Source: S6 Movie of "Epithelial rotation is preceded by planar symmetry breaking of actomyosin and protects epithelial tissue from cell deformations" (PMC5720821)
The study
The authors film egg chambers dissected from fly ovaries and cultured ex vivo with fast confocal imaging. The follicle epithelium, a single cell layer around the germline cells, rotates within the surrounding basement membrane about the anterior-posterior axis. They ask how actin and non-muscle myosin II behave at the basal surface of these cells, and what the atypical cadherin Fat2 does.

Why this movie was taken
It shows actin in control (not fat2 mutant) follicle cells at stage 7-8, the period of fast rotation, alongside movies of myosin. Act5C-Gal4 drives UAS-LifeAct::GFP, which labels actin filaments (white on black). Expression is patchy, so dark areas can be cells without the label, and the edges of labelled cells can be told apart from their neighbours. Single panel, view of the basal surface, anterior on the left. Frames are 6 s apart, 30 frames; no clock is printed. Scale bar 5 µm.

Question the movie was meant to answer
How are actin filaments and cell edges arranged at the basal surface, and how do the actin signals and the cells move over time?

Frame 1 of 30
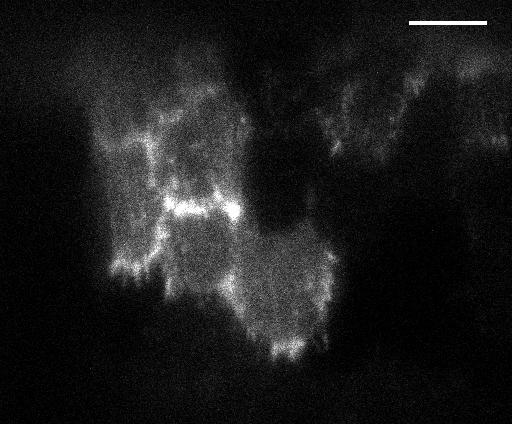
The follicle cells form a single-layered epithelium whose basal surfaces crawl over the basement membrane, carrying the whole egg chamber around its anterior-posterior axis. From other work, each cell pushes actin-rich protrusions under the neighbour ahead, while parallel basal actin bundles lie roughly across the anterior-posterior axis, along the direction of travel. Fat2, at a cell's trailing edge, helps the cell behind build its leading edge, so protrusions stay coordinated across the tissue. This control movie tests how filaments and edges behave when that system is intact.

Here the cells already look polarised around the circumference. LifeAct is concentrated at cell edges, and where labelled cells border unlabelled ones, short finger-like projections point to the same circumferential side in several cells. Those projections must belong to the labelled cells, and are probably leading-edge protrusions, although retraction fibres at a trailing edge would look similar until movement shows the direction. The brightest actin lies along a contact between two labelled cells, where a front and a rear probably overlap, so its owner is uncertain. The cell interiors carry weaker, grainy signal, partly unbound LifeAct, with few distinct bundles resolved. One frame cannot show whether the epithelium is rotating.

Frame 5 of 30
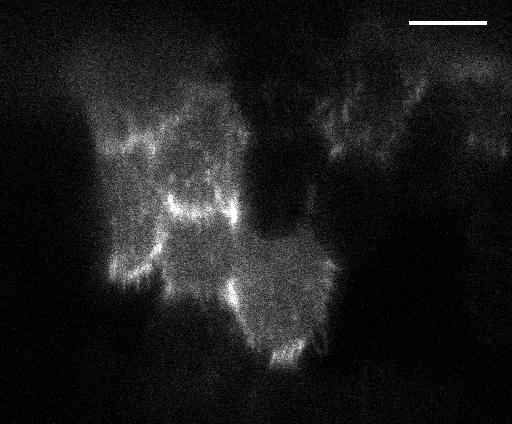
The labelled cells are migrating together toward the side their finger-like projections face, so those projections are most likely leading-edge protrusions rather than retraction fibres. Over 24 s most fronts in the main labelled group advance about 0.3 to 0.5 µm, while the foremost cell's rear and the brightest contact move only about 0.2 µm the same way and neighbours stay in contact. That is roughly 0.5 to 1.3 µm/min, plausible for fast rotation, although so short a shift could include drift of the whole chamber.

Actin reorganises faster than the cells advance. At the brightest contact, LifeAct thins and dims in the middle but stays strong at both corners, while the streak on the side contact between the middle and foremost cells brightens without yet shortening from its roughly 3 µm length. The foremost cell's two-lobed patch becomes a slanted band with short striations along the direction of travel, probably bundled filaments in its protrusions. This suggests that filaments assemble and disassemble locally within tens of seconds while each front persists. Myosin-driven gathering could contribute, but LifeAct alone cannot show it.

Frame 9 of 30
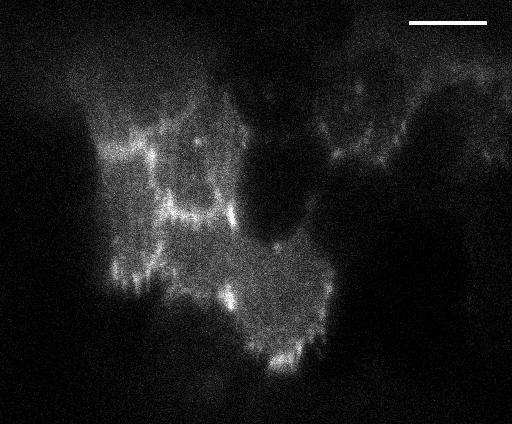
The sheet keeps travelling the same way, but its edges do not keep equal pace: in 24 s the foremost and left cells' fronts and the bright front-rear contact behind the middle cell move about 0.3 to 0.4 µm, while the foremost cell's rear moves only about 0.15 µm. Steady motion in one direction favours rotation, but whole-chamber drift is not excluded.

Meanwhile individual leading edges remodel without halting the group. The left cell's nearly continuous front band breaks up over successive frames into separate forward-pointing spikes, probably because actin between the bundles disassembles while the bundles persist or are rebuilt. Its middle neighbour's near front corner thins, loses its projection and does not advance, suggesting a local pause or retraction, although the rest of that front moves on.

The streak on the middle-foremost side contact shortens abruptly from about 3 to 2 µm and then travels with its cells, so it is probably attached to that contact. LifeAct also rises along the left cell's rear contact and its side contact with the cell behind its neighbour, while its contact with the middle neighbour dims. Local filament assembly or gathering would explain the gains, as could contacts shifting into the focal plane.

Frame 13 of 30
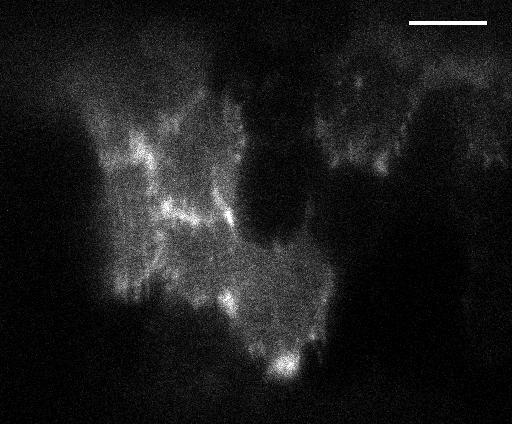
The group keeps advancing while actin at its fronts and contacts is redistributed. The foremost cell's slanted front band condenses into one rounded, intense LifeAct focus as that front moves about 0.4 µm. Its filaments have probably packed together or been rebuilt at the tip, though a tip tilting in focus could look similar. The middle neighbour's front gains a fresh LifeAct patch and moves about 0.2 µm, but its near corner remains stalled, so one cell's leading edge can advance in parts. A separate labelled cell farther posterior advances about 0.5 µm and gains actin at one front corner, so the motion is not confined to the main group, though drift remains possible.

At the contacts, the streak at the posterior end of the bright front-rear contact becomes continuous with an oblique strand behind it, forming a cable, perhaps a bundle under tension. The left cell's contact with its middle neighbour keeps dimming, whereas its contact with the cell behind that neighbour holds the LifeAct it gained, and its rear contact moves forward about 0.5 µm. Parallel striations along the travel axis, faint before, stand out best in the left cell, consistent with basal bundles.

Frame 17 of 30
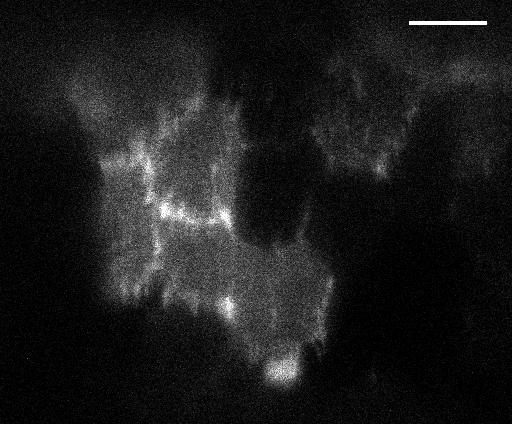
The group keeps advancing, about 0.4 µm in 24 s at the foremost front and its side streak but only about 0.15 µm at the left cell's front and 0.1 µm at the bright front-rear contact, so the sheet's progress averages over unequal steps by single cells. The middle neighbour's stalled near corner now moves forward about 0.4 µm and catches up, and its front patch gives way to separate forward-pointing spikes, resembling the left cell's earlier change. Actin at the bright front-rear contact reorganises gradually: its broad band narrows, and a thin line of LifeAct bridges the gap to the opposite corner. Filaments there have probably been rebuilt along the junction, or the overlapping protrusion has thinned. The oblique cable shortens into a compact corner focus, so it was short-lived.

The left cell's contact with its middle neighbour regains LifeAct as a sharper line, from local assembly or gathering; a focus change could contribute. The foremost focus spreads and dims slightly, probably as packed filaments loosen, though tilt or defocus remains possible. Striations in the left cell become much less distinct. Myosin-marked stress fibres in stage 7 follicle cells have a half-life near 34 min (PMC8610420), so a small focus shift is likelier than their disassembly in 24 s.

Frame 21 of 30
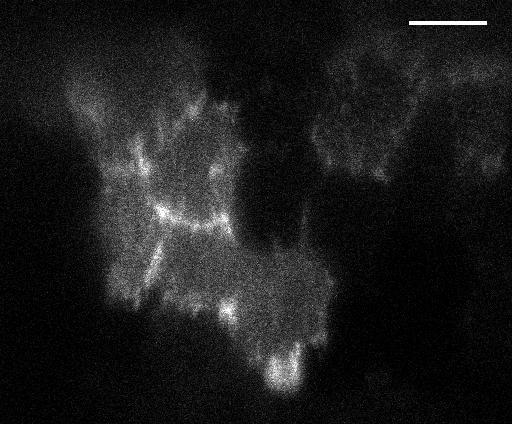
The group keeps advancing while the foremost cell rebuilds the actin in its leading protrusion. Its rounded LifeAct focus opens over successive frames into two parallel prongs along the direction of travel, one reaching back along the protrusion's posterior side, as the tip advances about 0.4 µm. The packed filaments have probably sorted into bundles, with actin between them disassembling. This internal pattern makes tilt or defocus alone a less likely explanation for the earlier spreading. The same cell's posterior side edge loses LifeAct, so enrichment there was temporary.

The left cell's side contact straightens, and its LifeAct becomes a short oblique bar nearer the front, separated from the bright front-rear contact. Filaments probably disassembled at the rear end and assembled or gathered forward; straightening would fit tension, which LifeAct cannot measure. The middle neighbour's spikes merge into a low, patchy band, so spiky and band-like fronts interconvert. The bright front-rear contact stays continuous and moves forward with the cells.

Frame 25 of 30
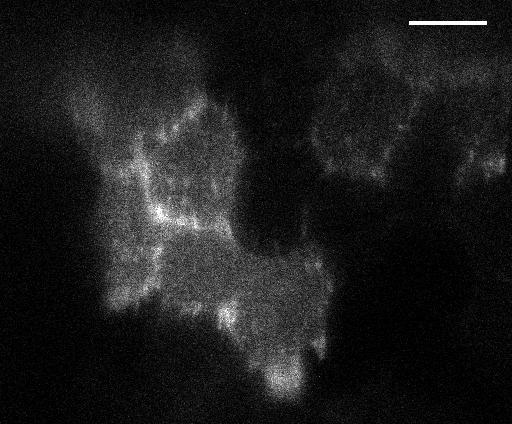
The epithelium keeps advancing unevenly as actin shifts between bundled and diffuse forms at its fronts. The foremost cell's tip and rear each gain about 0.4 µm while its two prongs gradually lose contrast and become a broad LifeAct patch, probably through bundle loosening or turnover; lifting out of focus could contribute. A second, smaller protrusion at that cell's posterior front corner flares with LifeAct and fades again within about 24 s. The bright front-rear contact and the separate posterior cell's front move only about 0.1 µm, so uniform drift alone cannot explain the motion.

The left cell's separate spikes merge into a slanted front band as its edge moves forward, repeating the switch seen in its neighbour. Its side contact bends and its compact bar weakens, while the forward end joins this band, so the straightened state was brief.

Behind the bright front-rear contact, a side-contact streak extends into its anterior corner as the posterior corner dims. Filaments probably assemble or gather along one junction while disassembling at the other end. A thin strand trailing the foremost cell has faded, and its far end has moved forward with the cell since the start. It may be a retraction fibre being drawn in, but not one still fixed at its far end.

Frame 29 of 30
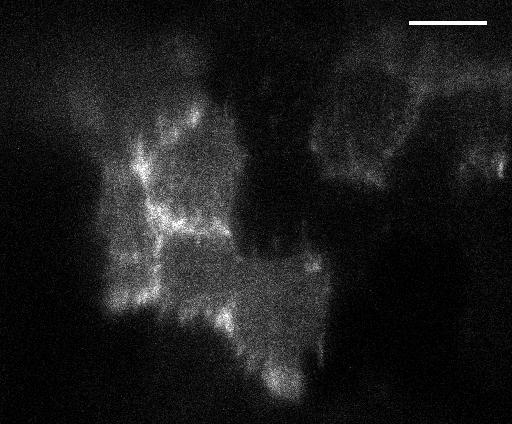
The sheet keeps advancing by unequal steps, and the lead passes between cells. The foremost tip stops and its LifeAct dims, the brightest part shrinking to about half, probably as filaments there disassemble, though loss of focus could contribute. The middle neighbour's front and the separate posterior cell's front now gain about 0.4 µm, the middle one as its low band spreads into ragged, forward-pointing spikes, while the left cell's front moves about 0.25 µm. The foremost cell's rear still moves forward about 0.2 µm, so the cell shortens slightly along the travel axis. Short strands at that rear could be retraction fibres, where adhesions release late.

Actin at the contacts is redistributed again. The bright front-rear contact broadens as its intense anterior corner spreads along it, probably through new filaments in the overlapping protrusion, though tilt could contribute. The left cell's side contact straightens and fills with LifeAct, linking that corner to the left cell's front and repeating its earlier cycle. Farther back, the side-contact streak gathers into one compact focus. Local assembly or myosin-driven gathering could produce these changes; LifeAct cannot separate them. Throughout, the cells' front-rear polarity outlasts each actin structure.

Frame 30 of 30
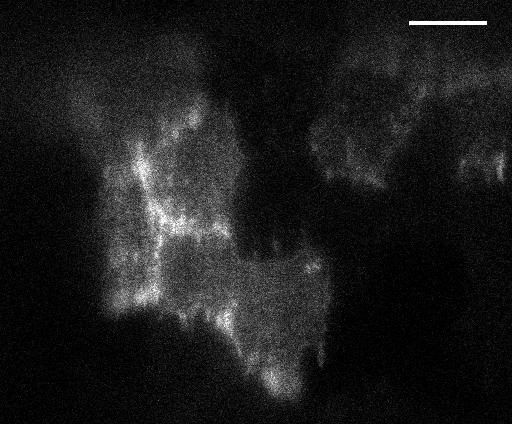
The cells keep their front-rear polarity in this last 6 s, while actin changes on a finer scale. At the roughly 0.5 to 0.9 µm/min of the preceding minutes, an edge should move only about 0.1 µm or less in this time, too little to resolve here.

The middle neighbour's ragged front sharpens into a few distinct forward-pointing spikes, one clearly longer, continuing its switch from band to spikes. Bundles there are probably being extended or exposed as actin between them disassembles. Along the foremost cell's anterior side, LifeAct joins the compact streak to the tip as a thin line, perhaps newly aligned filaments.

At the bright front-rear contact, LifeAct thins between the broad anterior band and the posterior corner, but one frame cannot separate this from flicker. The foremost tip and compact foci persist, as do the short strands behind the foremost cell, which may be retraction fibres. Stable basal bundles remain unresolved, and full rotation is inferred from this brief, directional motion.

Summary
Follicle cells crawl collectively over the basement membrane, each extending actin-rich protrusions ahead. From other work, this rotates the egg chamber, with Fat2 at trailing edges coordinating the fronts (PMC9576270). In this control movie, labelled cells move circumferentially, toward the side their projections face, while keeping their contacts. From 0 to 174 s the foremost cell's front advances about 2.5 µm (0.9 µm/min), the left cell's about 2.1 µm and the separate posterior cell's about 2.0 µm, but the foremost cell's rear only about 1.5 µm and the bright front-rear contact about 1.3 µm (0.45 µm/min). The foremost cell therefore lengthens by nearly 1 µm.

Actin rearranges within this steady motion. The left cell's front band breaks into spikes by 48 s and re-forms by 144 s. The middle neighbour's near front corner stalls from about 24 to 72 s and recovers by 96 s while the rest of its front keeps moving; the front is spiky at 96 s, band-like at 120–144 s, then spiky again. The foremost tip's LifeAct condenses by 72 s, divides into two prongs by 120 s, broadens by 144 s and dims as the tip stops by 168 s. Side contacts gain and lose LifeAct. Front-rear polarity outlasts these structures.

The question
The movie answers partly. Arrangement at edges is clear: LifeAct concentrates at leading edges, at front-rear contacts and in parts of side contacts, with projections facing the travel direction (frames 1, 9, 17, 30). Movement is also clear: cells advance together but unevenly, with little shift along the anterior-posterior axis, while actin bands, spikes and foci remodel over tens of seconds (frames 9, 17, 25, 30). Basal bundles are not resolved one by one, but the left cell has fine striations along the travel axis from the start, clearest around frame 13 and weak after frame 17. Since myosin-marked basal stress fibres last tens of minutes (PMC8610420), that fading is probably focus. LifeAct itself can alter actin organisation in these cells (PMC8610420). Full rotation is inferred, since drift could contribute, though unequal edge motion excludes uniform drift alone. Without myosin or a *fat2* mutant here, their roles remain untested.

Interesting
1. The foremost cell's rear, bordering unlabelled cells, stays dim apart from short strands, whereas the contact behind the middle cell is bright. The bright actin there probably belongs mostly to the follower's leading edge. Moderate confidence, as this is one mosaic boundary. Two-colour LifeAct clones would assign ownership.

2. Fronts switch between bands and spikes over roughly a minute, in different cells at different times. From other work, Ena-dependent filopodia are embedded in lamellipodia built by the WAVE complex (PMC9576270), so branched actin between bundles may come and go while polarity persists. The switching is fairly certain; the mechanism is a guess, and focus contributes. Fast z-stacks with Ena and Scar reporters, then depletion of each, would test it.

3. A LifeAct streak near the front of the middle-foremost side contact is present from the first frame, shortens from about 3 to 2 µm at 30 s, and then travels about 1.5 µm with the cells to the end, while most other contact foci are transient. It could be a junctional anchor or a site of tension. Persistence is clear, function speculative. E-cadherin and myosin co-imaging, photobleaching and laser cutting would test turnover and tension.

